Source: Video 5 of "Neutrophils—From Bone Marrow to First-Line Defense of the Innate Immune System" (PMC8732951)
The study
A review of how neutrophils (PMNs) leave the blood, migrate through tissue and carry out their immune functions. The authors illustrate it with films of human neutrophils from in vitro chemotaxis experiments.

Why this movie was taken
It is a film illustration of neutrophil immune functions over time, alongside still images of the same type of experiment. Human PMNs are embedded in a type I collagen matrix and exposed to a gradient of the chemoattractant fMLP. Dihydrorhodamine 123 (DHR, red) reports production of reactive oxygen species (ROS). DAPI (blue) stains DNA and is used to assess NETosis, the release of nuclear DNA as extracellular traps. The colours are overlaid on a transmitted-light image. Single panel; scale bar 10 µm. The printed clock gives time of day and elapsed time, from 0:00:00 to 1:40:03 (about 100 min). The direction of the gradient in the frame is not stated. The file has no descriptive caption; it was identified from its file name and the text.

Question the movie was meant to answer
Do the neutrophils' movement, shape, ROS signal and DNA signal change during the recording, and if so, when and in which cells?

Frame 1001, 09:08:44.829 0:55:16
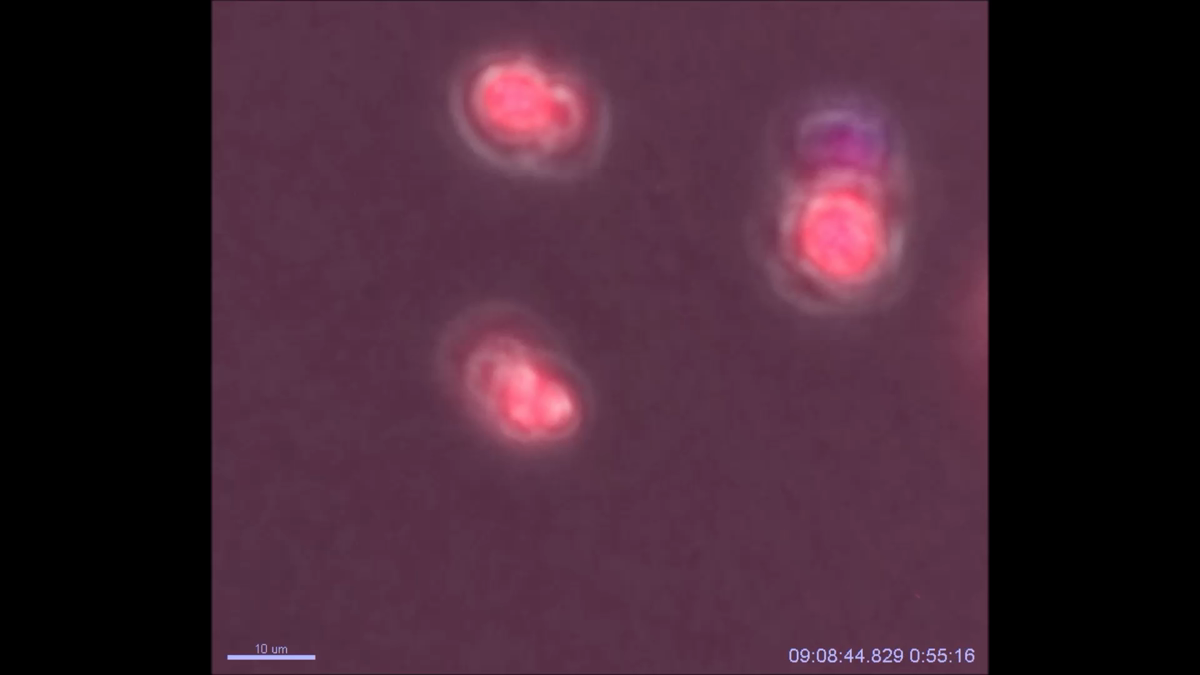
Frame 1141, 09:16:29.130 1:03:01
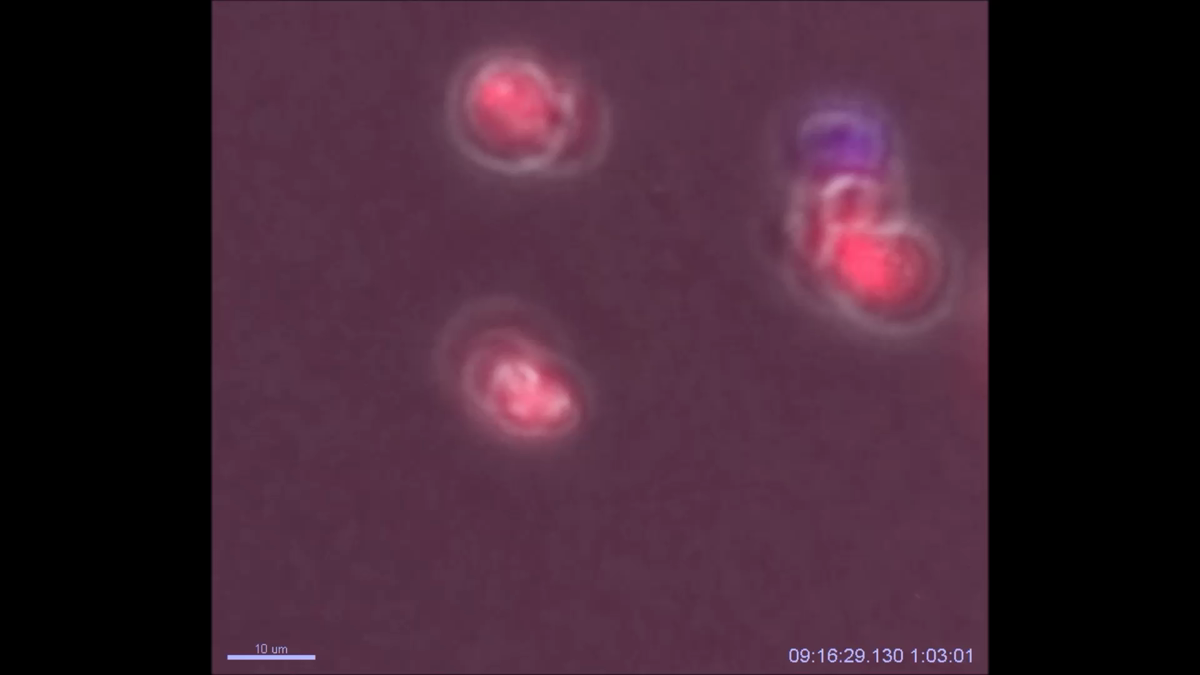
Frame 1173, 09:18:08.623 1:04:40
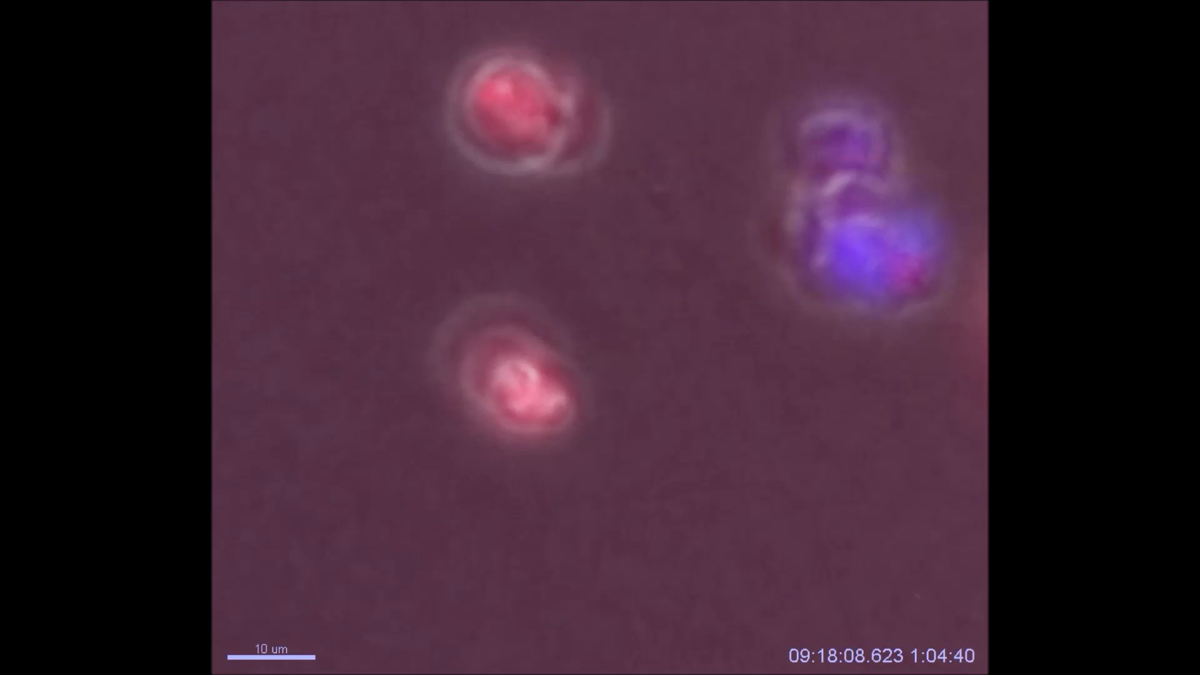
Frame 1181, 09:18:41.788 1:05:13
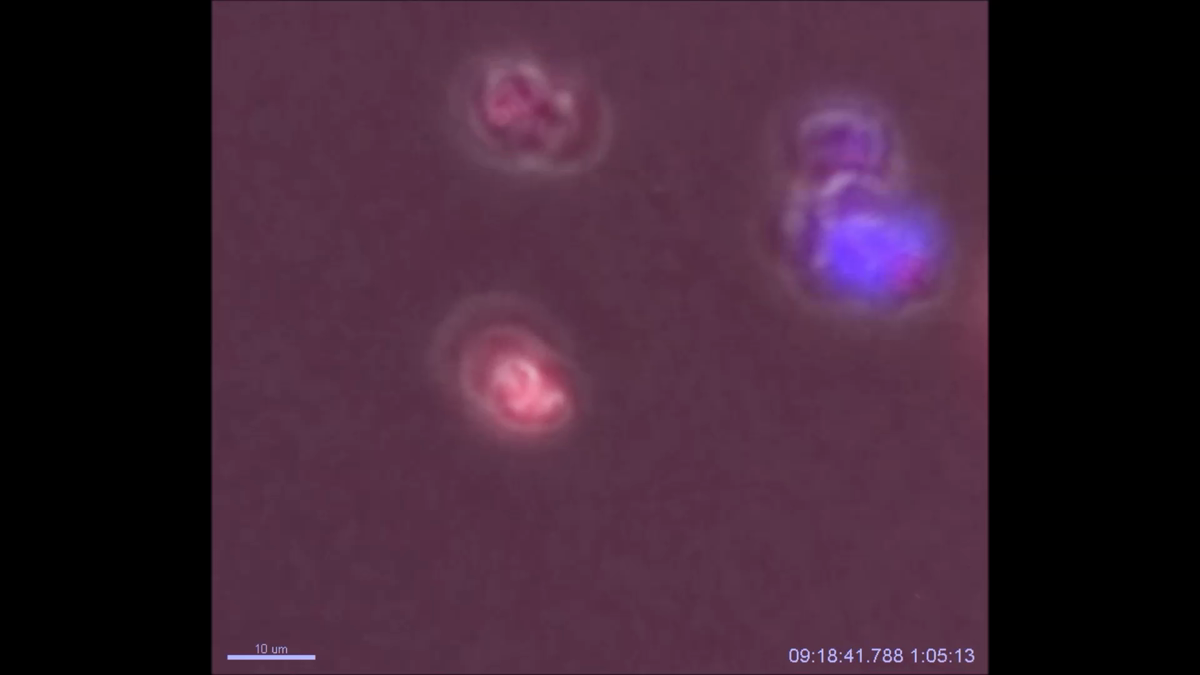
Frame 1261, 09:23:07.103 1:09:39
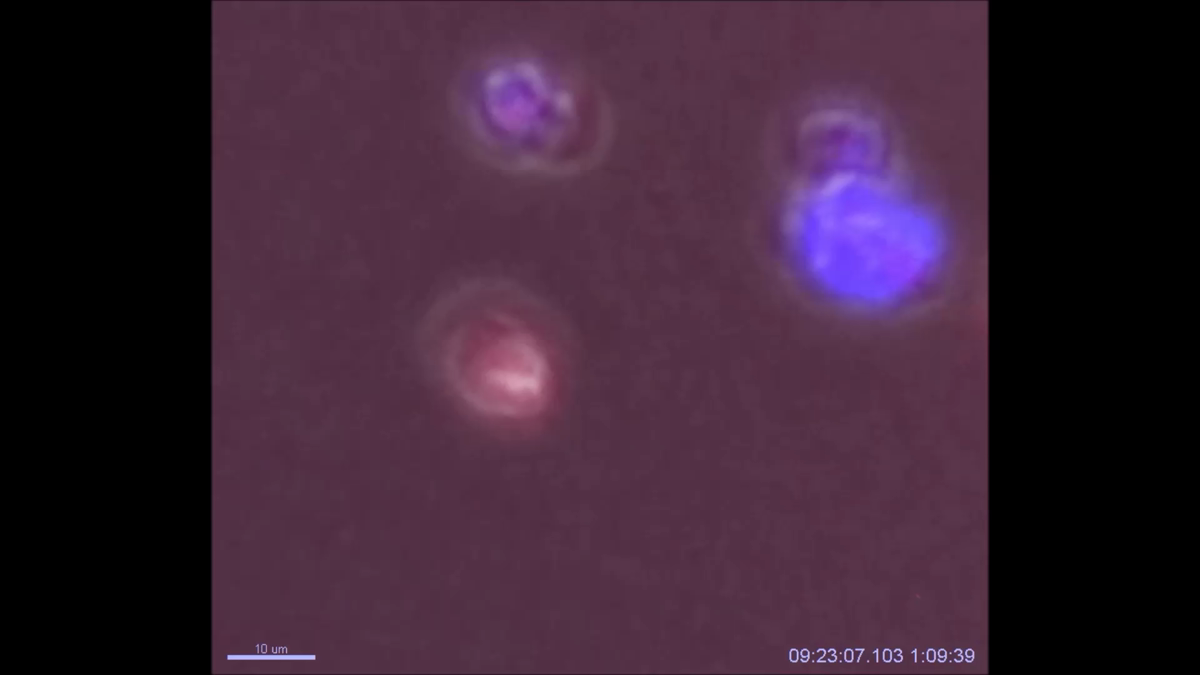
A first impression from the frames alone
After about 20 min without a rupture, three neutrophils lyse within about 7 min, and an off-field DHR source fades in the same window. Seen: after the upper right cell empties at 43:07, nothing else lyses until the lower right cell at about 1:04:07. The uppermost follows at 1:05:13 and the middle at 1:10:45, although they lie roughly 40 µm from the lower right cell and do not touch it. A DHR haze has sat at the right border since about 14 min, where the border neutrophil left, so that cell probably stopped just outside the field. The haze is still present at 1:05:13, faint at 1:08:32 to 1:09:39, and almost gone by 1:11:18, so a fifth neutrophil may have emptied too. Inference: the clustering could come from a shared timer (light dose, dye load, ATP loss, bath oxidation) or from contents of the first large rupture reaching neighbours. Three or four events can cluster by chance. The notes treat lysis as cell-specific and do not use the border haze.

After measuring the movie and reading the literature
Three neutrophils burst within minutes, cause unproven
Three of the four neutrophils seen bursting in this small field did so within about seven minutes, but four cells cannot show that they influence one another, and the glow of a hidden neighbour had been fading for 25 minutes before those bursts began.

What cannot be tested comes first: this film has four cells, no dark control, no washout and no DNase. The cause of any clustering is therefore untested.

What is seen is simple. Four human neutrophils stop crawling, glow red with oxidised DHR and burst, losing red while DAPI reaches their DNA. The bursts come at 43.1, 64.1, 65.2 and 70.7 min; each is abrupt and confined to one cell. So 3 of 4 fall within 6.6 min after a 21-minute pause.

The glow at the right border is also real, and Figure 7 shows a cell edge there. But it does not go out in step with the bursts. It fades from about 39 min, and 61% is lost before the cluster begins, in parallel with cells that are still intact. Between 64 and 70 min it kept 59% of its signal and the intact middle cell 60%. A last drop at 72-73 min might be a fifth burst, but coincides with a video-compression refresh. It cannot be counted.

Does the cluster need coupling? Random placement over the observed 28 min gives three in 6.7 min in 40% of draws, and 9-13% over longer windows. Against this, the broad spread of the wide-field movies would give it in only 2-3%. So chance suffices only if the schedules here are narrow, which I infer from these same cells. 

Direct triggering has little support. The 43-minute burst touched the lower right cell and nothing followed for 21 min. In Videos 3 and 2 (41 and 21 late events) neighbours within 50 µm are not significantly synchronised (p=0.30 and 0.24), while planted coupling of 40% of cells was recovered with at least 92% power. A first run on Video 2 had shown clustering (p=0.002); it vanished when doubly detected cells were merged and early misdetections dropped. That merge leaves synchrony of touching cells untested, and weak coupling could be missed.

These four cells burst earlier than most wide-field cells and than the group's published half-time of about 250 min. Light of similar colours can itself induce NETosis, but stimulus or donor may equally explain it, since the paper's own x10 overview is also fast.

The source paper already states that cells undergo NETosis 'one after another'. Broad single-cell timing is published for 139 PMA-treated cells, and spread between neighbours for denser cultures. I commit to uncoupled lysis on similar schedules, about 60%, with a shared factor such as light next at 28%. Only the rupture times and haze decay of this one field are left as new, and interest is low.

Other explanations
(a) A shared factor (light dose, dye load, donor or stimulus strength) narrows and advances lysis without cell-to-cell signalling: about 28%; it can underlie the lead account. For: 4 of 4 cells lyse by 71 min; wide-field events after 100 min have medians of 161-178 min, though that cutoff removes early events and clocks may start differently; the group's mean NETosis half-time in collagen I is 251.6 ± 59.0 min from gel contact; UVA/blue light induces NETosis dose-dependently, and the group's protocol excites at 385 and 490 nm. Against: no dose, no unlit control; Figure 7's x10 overview also shows most red cells blue by 105 min.
(b) The lower-right rupture triggers its neighbours: about 8%. For: order and distance allow it; secondary NETosis is published. Against: the 43.1-min rupture, touching the lower right cell, was followed by nothing for 21 min; delays of 1.1 and 6.6 min at equal distance; 0 of 2 wide-field movies show it. It was not tested by perturbation.
(c) Separate question, did the off-field cell also rupture at ~70-73 min: about 35%. For: final haze drop. Against: 61% of fading came earlier, parallels intact cells, and the drop coincides with a codec refresh.
(d) Display or focus artefact for the four visible drops: <2%; each is confined to one cell and has a matching blue rise.

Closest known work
Nearest: PMC8732951 (source; passages and Figure 7 opened): same cells, one-after-another NETosis; no timing statistics. Left as new: only the measured times of four ruptures and the haze decay.
PMC6138659 (opened, passages): 139 single neutrophils after PMA have 'broad' onset distributions, mean NET release 116 ± 4 min (SEM); chromatin swelling is passive after ~56 min and ruptures the membrane. Same cell-level timing idea; differs in PMA, no DHR, no collagen, no neighbour test in passages read.
PMC8589351 (opened, passages): same group's assay; half-time 251.6 ± 59.0 min in collagen I, 'no fixed timeline'; population level.
PMC7448108 (opened, passages): same assay with PMA; rupture after ROS; population half-times.
PMC10980821 (opened, passages): NETotic cells induce secondary NETosis in nearby naive cells; dense cultures, unlike these sparse activated cells.
PMC6823194 (opened, passages): UVA/blue light induces NETosis, DNA clouds 1-2 h after light; no fMLP or DHR.
PMC10051944: seen in search only, not opened.

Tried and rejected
Haze as global background fading: rejected, local excess remains after background subtraction. Haze as synchronous with the ruptures: rejected for most of its loss. First wide-field detector too strict (3 and 5 events), discarded. Second detector (52 and 42 events) included migrating, defocusing and doubly detected cells; in that run Video 2 gave apparent clustering (<50 µm 9 against 2.8, p=0.002; <100 µm 18 against 8.3, p=0.001; median p=0.005 at <100 µm; and nearest-neighbour quartets with 3 of 4 within 7 min 19% against 1.2%), against my reading. After dropping events before 100 min and merging close same-time detections it vanished (p=0.24-0.54). The merge also removes true neighbours closer than 15-22 µm and within 9 min, so synchrony between touching cells is untested. Not possible here: DNase, washout, light-dose, density comparison, raw channels. Literature search limited to titles and abstracts.

